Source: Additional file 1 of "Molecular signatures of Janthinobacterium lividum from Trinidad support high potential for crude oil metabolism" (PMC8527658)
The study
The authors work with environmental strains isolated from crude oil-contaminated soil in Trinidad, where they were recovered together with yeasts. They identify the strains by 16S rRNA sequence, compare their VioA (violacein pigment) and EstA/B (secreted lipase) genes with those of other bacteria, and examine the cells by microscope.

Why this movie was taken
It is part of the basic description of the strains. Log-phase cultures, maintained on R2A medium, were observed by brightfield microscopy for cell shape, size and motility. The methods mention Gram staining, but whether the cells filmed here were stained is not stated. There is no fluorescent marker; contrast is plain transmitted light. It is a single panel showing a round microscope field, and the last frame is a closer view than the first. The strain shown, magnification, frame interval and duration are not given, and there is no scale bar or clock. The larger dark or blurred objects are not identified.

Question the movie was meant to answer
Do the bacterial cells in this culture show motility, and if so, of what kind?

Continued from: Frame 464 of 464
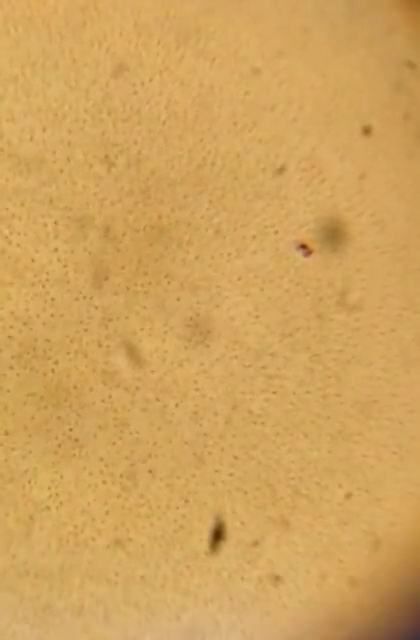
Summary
*Janthinobacterium lividum* is known from other work as a motile rod [PMC4657372] that can also settle into biofilms; this log-phase culture was filmed to see whether its cells move. At frame 1 the bacteria form a dense crowd of barely resolved specks. The view closes in by frame 69, and refocusing separates the cells by frame 124. They remain mostly single and dispersed through frame 464, without a swarm front, lasting clustering or visible biofilm.

Throughout, hundreds of the darker cells can be followed for tens of frames, and they jiggle. In roughly thirty frames a cell typically ends about one cell width from its start, rarely more than three, and squared displacement grows roughly in proportion to time, as in Brownian diffusion. The wandering shrinks and grows with magnification as movement in the specimen should, and fixed-looking bodies shift much less. A two-lobed body turns upright between frames 124 and 175, then creeps and tilts back between 374 and 432 and nearly stops by 464, probably as a passive particle.

Widespread fading and reappearance, including at 233 and 317, follow moving shadows, focus and magnification rather than cell migration. No clock gives real times; about one frame in six repeats its predecessor, as in ordinary video converted from about 25 to 30 frames per second, which would make the film about 15 seconds long.

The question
The cells do move, but the movement seen is of the Brownian kind: small, independent, random steps. It is not the directed travel of flagellar swimming. No cell clear enough to follow makes a straight run of several body lengths, and the displacements look like those of one population, with no distinct fast or stuck group. If the rate is ordinary and a speck is about a micrometre wide, the wandering is also about as strong as expected for passive cells of that size (calculated elsewhere as 0.30 square micrometres per second at 33 °C for a 1-micrometre cell [PMC9069135]).

This argues against vigorous swimming by the clearer cells, swarming and strong flow. It does not show that the strain is non-motile: faint, out-of-focus or rare swimmers could be missed, slow movement cannot be separated from diffusion without a scale and frame interval, and a liquid film is not a test of surface movement such as twitching.

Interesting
First, a species known to be motile shows only passive jiggling here. The cells may be unflagellated under these conditions, short of oxygen or energy beneath the coverslip, or from a strain that swims poorly. I am fairly confident of the jiggling but not of its cause. Timed, uncompressed video of a fresh drop, killed cells as the Brownian baseline, flagellar staining and a soft-agar swimming test would separate these.

Second, the two-lobed body shifts and turns relative to other large bodies, and late in the movie the cells share a weaker shift in the same direction. I am fairly confident that it moves passively, but not of its identity: budding yeast, clump or mineral grain. Its coloured fringes suggest strong refraction or lens error, not violacein specifically. Calcofluor staining and crossed polarisers would help identify it; tracking inert beads would test passive drift.

Third, the bacteria do not visibly gather around the larger bodies. This could mean they neither attract nor bind cells, but confidence is low because some may lie outside the specimen plane. Mixing labelled bacteria with identified yeast or oil droplets, then measuring cell density around them, would test this.

